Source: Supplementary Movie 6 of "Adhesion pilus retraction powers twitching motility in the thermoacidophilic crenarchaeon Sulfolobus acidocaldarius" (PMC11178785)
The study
The authors film live S. acidocaldarius, which grows in hot acid, at 75 °C on a glass coverslip. They follow single cells by automated tracking and compare strains lacking genes for different type IV pili, thin surface filaments, to ask what these contribute to cell behaviour on the surface.

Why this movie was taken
It compares three deletion mutants of the adhesion (Aap) pilus operon: aapA (a pilin proposed to be a minor one), aapB (the major pilin) and aapX (function unclear, annotated as an iron-sulfur oxidoreductase). Panels: top left, title and clock (min:s); top right, aapA; bottom left, aapB; bottom right, aapX. There is no wild-type panel. Imaging is differential interference contrast, without fluorescence. Coloured lines are software tracks, one colour per cell; the detector was trained to pick in-focus, surface-adhered cells and ignore out-of-focus cells and debris. One frame per second, clock 00:00 to 04:58. Scale bar 5 µm.

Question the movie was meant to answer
How do cells of each mutant behave on the glass over five minutes, and do the three strains differ?

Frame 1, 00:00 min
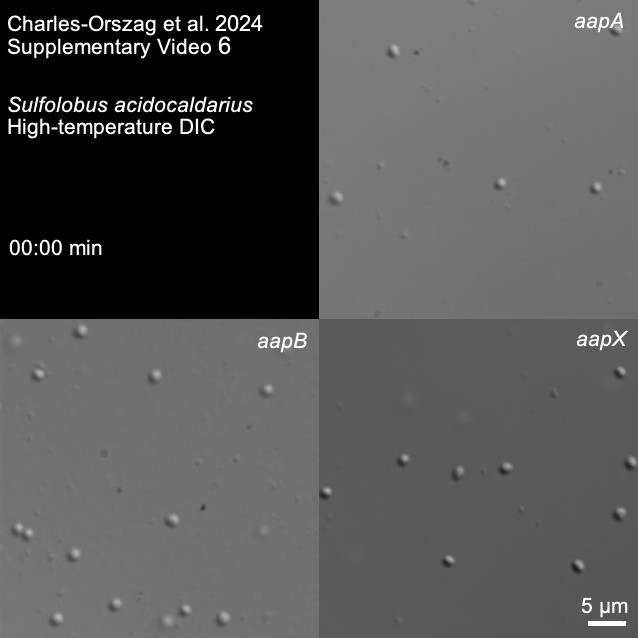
Each round body is a single *Sulfolobus acidocaldarius* cell, a coccus just over 1 µm wide, enclosed by a membrane and a protein S-layer. In other work this archaeon makes several type IV-like filaments: the rotating archaellum for swimming, UV-induced Ups pili for cell-to-cell contact and DNA exchange, and Aap pili for adhesion. Aap pili grow as an ATPase, AapE, and a membrane platform, AapF, add pilin subunits at the base. Many bacteria pull themselves along by retracting such pili with a dedicated second ATPase; archaea lack a clear PilT counterpart, yet Aap pili have been linked to twitching over surfaces (PMC11607397). Cryo-EM work finds a filament made of AapB alone: aapA mutants still assemble Aap pili and aapB mutants lose them (PMC11178815), while AapX is reported as needed to make them (PMC4371748). The deletions therefore probably compare pili without a minor pilin against no Aap pili at all.

At time zero, all three mutants have cells in sharp focus at the glass, so none of these genes is strictly needed to reach it. Adhesion is not yet proven, since a settled cell would look the same. The aapB and aapX fields also hold blurred cells, probably suspended above the glass. Two touching aapB cells may be recent sisters or chance neighbours. No tracks exist yet, and differing cell numbers in single fields cannot rank adhesion.

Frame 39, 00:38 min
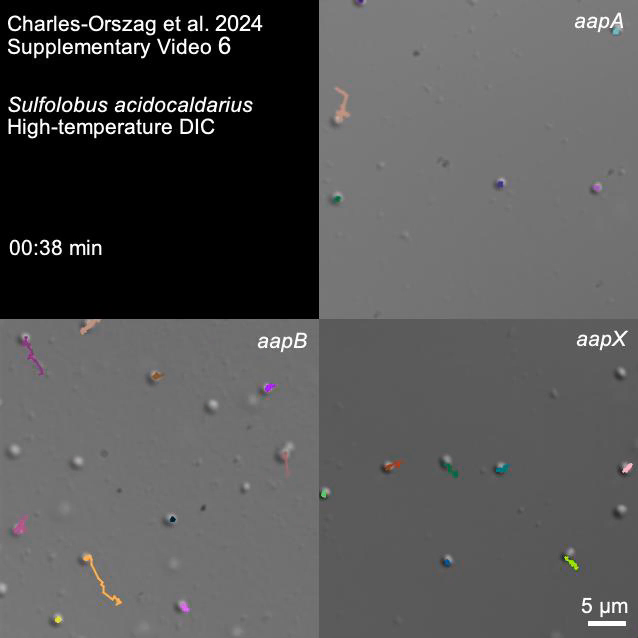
Cells of all three mutants now show real adhesion. A free micron-sized coccus at 75 °C should diffuse a micron or more each second, yet several keep their place for 38 s, including three aapA cells and the central aapB cell.

Some attached cells also travel. One aapB cell covers about 7 µm in 20 s along a fairly straight, stepwise path, then stops; another moves about 5 µm, mostly early. Both travel in almost the same direction, while neighbours stay still. A shared push such as flow, acting on loosely held cells, would do this. Pulling by filaments is the alternative, but loss of the major pilin means intact Aap pili are probably not the source; archaella or other filaments remain possible.

Attachment is reversible: the two touching aapB cells jostle around each other for about 10 s before one leaves, so that contact was not lasting. Another aapB cell is gone within 3 s, while a joined pair lands later and holds. One aapA cell disappears abruptly and a different one drifts in from the field edge, moves about 4 µm, then jitters in place. Tracked aapX cells creep only 1–2 µm or stay put, but the samples are too small to rank the strains.

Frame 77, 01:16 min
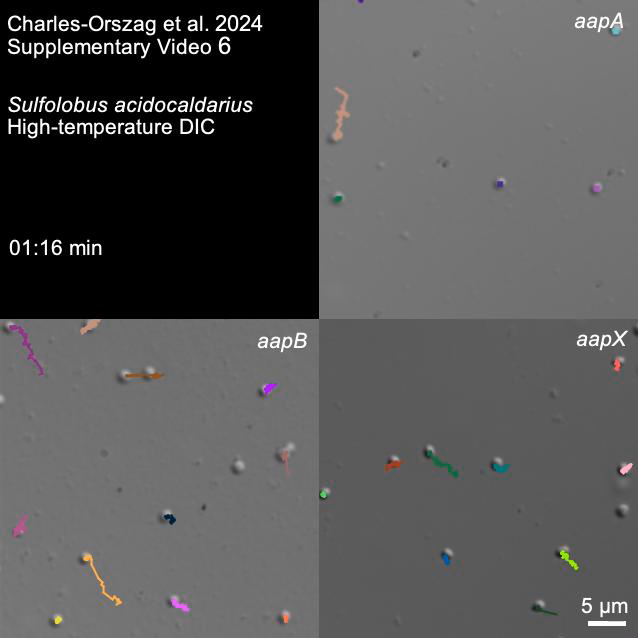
Cells of all three mutants keep hold of the glass, and some still shift in short bouts between pauses. The aapA mover travels about 2 µm within the first few seconds, then stays put while the other aapA cells remain fixed. One aapB cell resumes after a pause, covering almost 3 µm, while the earlier long-distance traveller stays parked. An aapX cell now moves about 2.5 µm, so this strain is not limited to creeping. Fixed debris excludes stage drift.

Intermittent movement would fit filaments attaching, pulling and releasing, but also loose tethers slipping. The aapB and aapX movers still share a rough heading, so flow could bias weakly held cells; the aapA mover runs nearly the opposite way in its own field, so no single direction covers all three panels.

Blurred aapB cells pass through from suspension, and new aapB and aapX cells settle, so even cells lacking the major pilin can still adhere. One aapB newcomer lands beside a tracked cell; the straight line joining them is probably a tracking identity switch, not travel.

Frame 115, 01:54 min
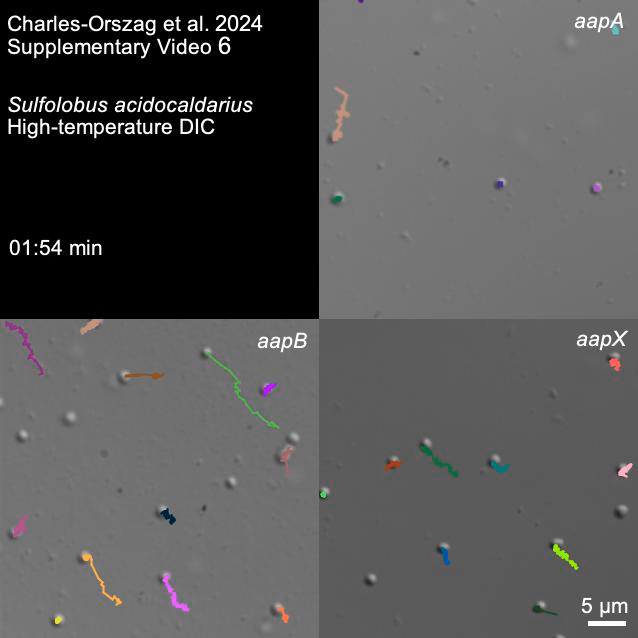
An aapB cell makes the longest excursion so far, about 13 µm in roughly 20 s. It runs at close to 0.8 µm/s, nearly stalls for several seconds, then speeds up again while staying in focus at the glass. A second aapB cell advances about 3.5 µm, and several aapX cells creep about 1 µm. The tracked aapA cells hold their places, a possible strain difference resting on only a handful of cells.

The moving aapB and aapX cells again head much the same way, now including the fastest one, which strengthens flow as a contributor. Weakly tethered cells could roll or slip downstream and catch again, so stop-and-go motion alone does not show pilus retraction; neighbours held more firmly would stay put. Active pulling by another filament remains possible.

Cells keep exchanging with the suspension. Of the two neighbouring aapB cells, the one that had held since the start is gone by 01:21, and the newcomer keeps its landing place, so a minute of holding does not make an attachment permanent. A newly landed aapX cell stays for over 20 s, creeping about 2 µm.

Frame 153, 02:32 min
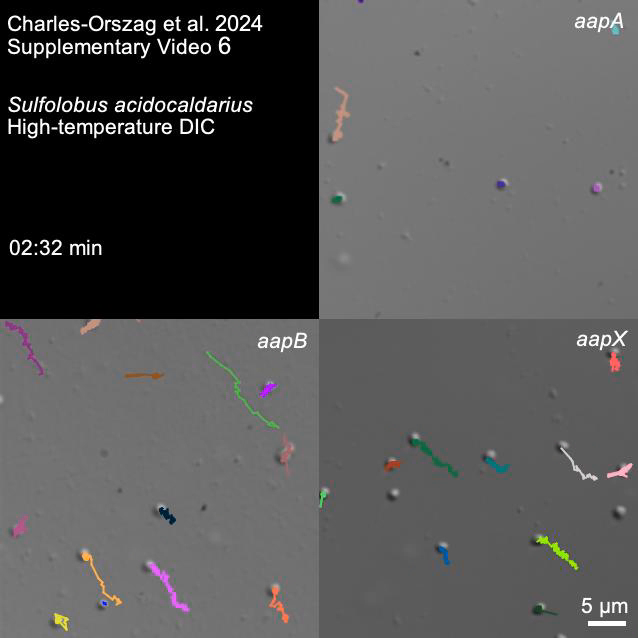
Movement continues as bouts interrupted by pauses, and the loosest cells are the ones that leave the glass. The aapB cell that made the 13 µm run disappears within 2 s of its end, so it was probably barely held. An untracked aapB cell then travels almost the same route, about 10 µm in 30 s with a long pause on the way, before it too is gone. Two cells taking one path is hard to explain by independent pulling and easy to explain by a local current. The aapB newcomer that outlasted its neighbour breaks loose, slides about 4 µm in a few seconds and is lost, while the earlier 7 µm traveller stays parked.

An aapX newcomer lands and jitters nearly in place for about 20 s. It then breaks into a run of about 5 µm in 8 s, so lacking aapX does not prevent fast displacement either. Two other aapX cells and two aapB cells advance 2–3 µm. Most head roughly the same way, which still favours slipping or rolling tethers biased by flow, though active pulling is not excluded. The side branch on the neighbouring aapX track points to the landing site and is probably an identity error.

The aapA cells again barely shift, strengthening the apparent contrast, but only for a few cells in one field.

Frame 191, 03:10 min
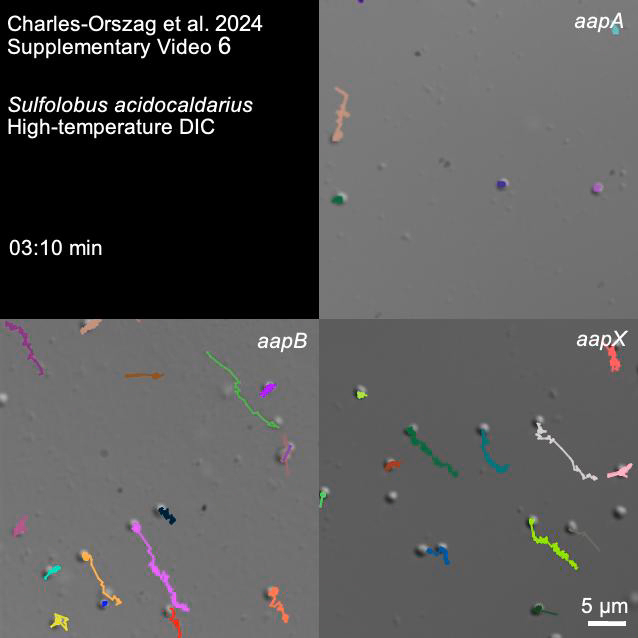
The aapB and aapX cells keep alternating between holding and slipping, each at its own time. One aapB cell covers about 5 µm in the first 13 s, then parks. A jittering aapX cell advances some 2 µm within 6 s and stops, while another creeps about 3.5 µm more gradually. This asynchrony argues against a single flow pulse, but fits individual attachments giving way under a steady bias. The aapX movers also bend their paths in a similar new direction, easier to explain by a shared drift than by independent pulling, though not proof of it.

Newcomers settle in both fields. One aapX arrival glides at the surface for a few micrometres and then catches; others jitter in place. The newly extended aapX track reaches a cell that landed beside a stationary one, probably an identity switch.

The aapA cells remain fixed. Their firmer hold could reflect the mutation, but also local flow or glass; without wild type, neither can be assigned.

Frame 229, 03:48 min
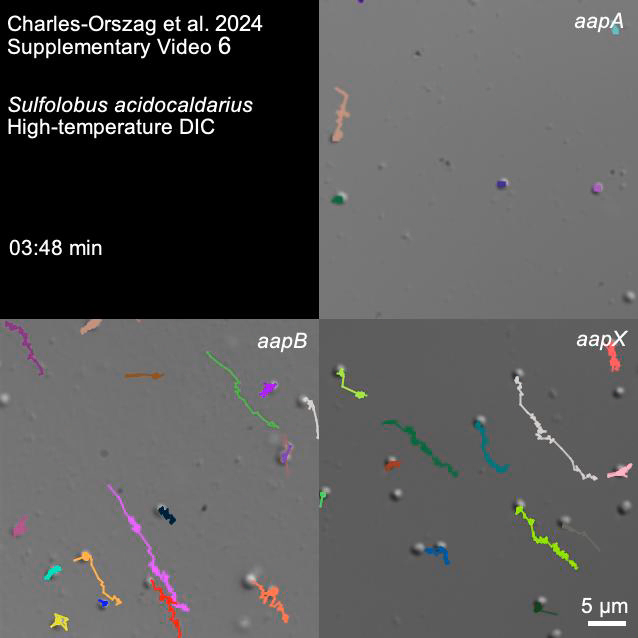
Long holds give way to sudden runs in the aapB and aapX mutants, and a run can end in either reattachment or loss. After about 35 s of little movement, one aapB cell shoots about 5 µm in some 4 s, and an aapX cell slides 3–4 µm; both are then gone from the surface, as after the earlier 13 µm run. Another aapX cell covers about 6 µm, mostly in 10–15 s, but catches and stays. An aapX cell that had held since landing breaks loose late, shifts about 4 µm with a sharp bend, and holds again.

Two aapB cells advance 3–4 µm near the end, and an arriving aapB cell glides about 5 µm before catching. Headings remain broadly shared, so tethers failing and reforming under drift still fit best. The sharp bend might reflect pivoting about a remaining tether or a brief pull by another filament; neither is resolved.

The tracked aapA cells still do not shift. A new aapA cell appears near the glass, too recently to judge its hold.

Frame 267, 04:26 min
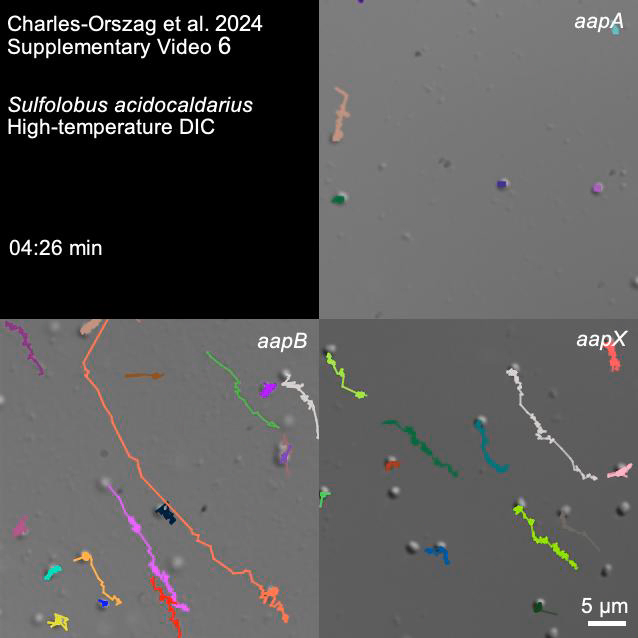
An aapB cell that had been alternating between holding and slipping breaks free and makes what may be the longest excursion yet. It is followed for about 15 µm in 18 s, slowly at first, then past a fixed neighbour without carrying it off. There the software loses it for four frames, and its track resumes some 5 µm ahead. A cell nearly stalls there for about 6 s, then runs on at almost 2 µm/s and nearly stalls again before vanishing. One cell could have made the whole 35 µm trip in about 30 s with a quick hop between, but a second cell settling from suspension could have taken over the track. Both parts keep the usual heading, and the cell stays about as distinct as attached ones. This fits failing tethers and flow, perhaps convection in the heated chamber, better than pulling by pili, though another filament could contribute. The track's last sharp turn, out of the field, comes in a single step with no cell on the path and is probably a linking error.

Loss continues: an aapB cell that had just crept forward lifts off within seconds. The recently arrived aapB cell moves about 4 µm and an aapX cell about 3 µm, while most others hold. The tracked aapA cells stay fixed; the recent arrival shifts about 2 µm to the field edge, so not every aapA cell is firmly held.

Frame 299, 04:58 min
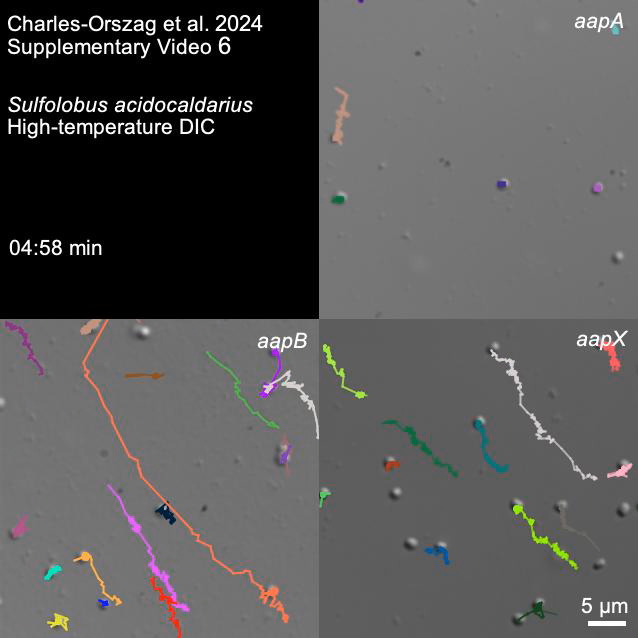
The aapB and aapX mutants end as they began, creeping and slipping on attachments that hold unevenly. One aapX cell creeps about 1 µm, pauses for about 8 s, then advances roughly 2.5 µm. The aapB cell that had just moved 4 µm slips another 3 µm along much the usual heading within a few seconds, then catches and holds to the end, so loosening does not always lead to loss. Its track and that of a neighbour trade cells meanwhile: the neighbour stays put, so the crossing lines are no interaction. The sideways aapX extension near the field's lower edge is likewise a switch, to a second cell that had long sat at that edge and now slides about 5 µm past the tracked one.

The three inner aapA cells still hold. An untracked cell near the field's edge lies about 4 µm inward, either the earlier arrival or a new one, and then stays.

Over five minutes, all three mutants adhere, while aapB and aapX cells shift more. Shared headings favour passive drift with failing tethers, but wild type under the same conditions and more cells are needed to decide what Aap pili contribute.

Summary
*S. acidocaldarius* cells hold to glass through contacts that form, slip and fail. Aap pili, built from pilins at the cell base, serve adhesion and twitching in other work, yet all three mutants kept cells on the glass at 75 °C, so other filaments or the cell surface probably contribute. By 00:38 several cells had clearly stopped diffusing. Most tracked aapA cells then stayed fixed to 04:58; one early newcomer moved about 6 µm before catching by 01:16.

In aapB and aapX, holding alternated with slow creep and sudden runs. An aapB cell ran about 13 µm by 01:54 and was lost soon after; a second aapB cell then followed nearly the same route. An aapX cell that broke loose before 02:32 had travelled over 20 µm net by 04:58. Between 03:54 and 04:26 an aapB track spans about 35 µm, though it may join two cells. Arrivals from suspension replaced some losses. The shared headings are best explained by tethers giving way under drift, though weak active pulling is not excluded.

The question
The movie answers partly. It shows well that all three mutants adhere and that adhesion is uneven and reversible. In these fields the strains differ: three inner aapA cells hardly move between 00:00 and 04:58, while many aapB and aapX cells creep or run (tracks at 02:32, 03:48 and 04:58). The net headings of fifteen aapB and aapX movers lie within about 40° of one another. Wild-type cells in the paper's first movie instead turn and double back, and cells lacking the platform AapF only jitter in place. So the aapB and aapX tracks do not look like wild-type twitching, as expected if Aap pili normally drive it. That remains inference: there is no wild-type panel here, each strain has one field and few cells, flow was not measured, and some tracks switch identity. The strain difference could therefore partly reflect local drift or glass.

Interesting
First, aapB cells adhere although this mutation removes Aap pili in other work (PMC11178815). Threads, an adhesive filament unrelated to type IV pili (PMC11607397), Ups pili, archaella or S-layer glycans could substitute. I am confident of the adhesion, not its cause. Combined deletions, labelled filaments and electron microscopy would test this.

Second, aapX movers in one field bend their paths in a similar way (03:10–04:58), and aapB runs share much the same heading. Convection pushing loosely tethered cells would explain this; I am moderately confident. Tracer beads, dead cells and reversed flow would separate drift from pulling.

Third, aapA cells seem to grip more firmly than aapB or aapX cells. In other work aapA mutants still assemble Aap pili but twitch much less (PMC11178815), and AapX is needed to make the pili (PMC4371748). Pili lacking a minor pilin might thus anchor cells that seldom pull or let go, while cells without pili slip. Against a complete block, another movie of the paper shows filaments on aapA cells that appear to shorten within seconds. Confidence is low to moderate: few cells, one field. Pilus counts per cell, complementation, and detachment under controlled shear, with wild type on the same coverslip, would test it.

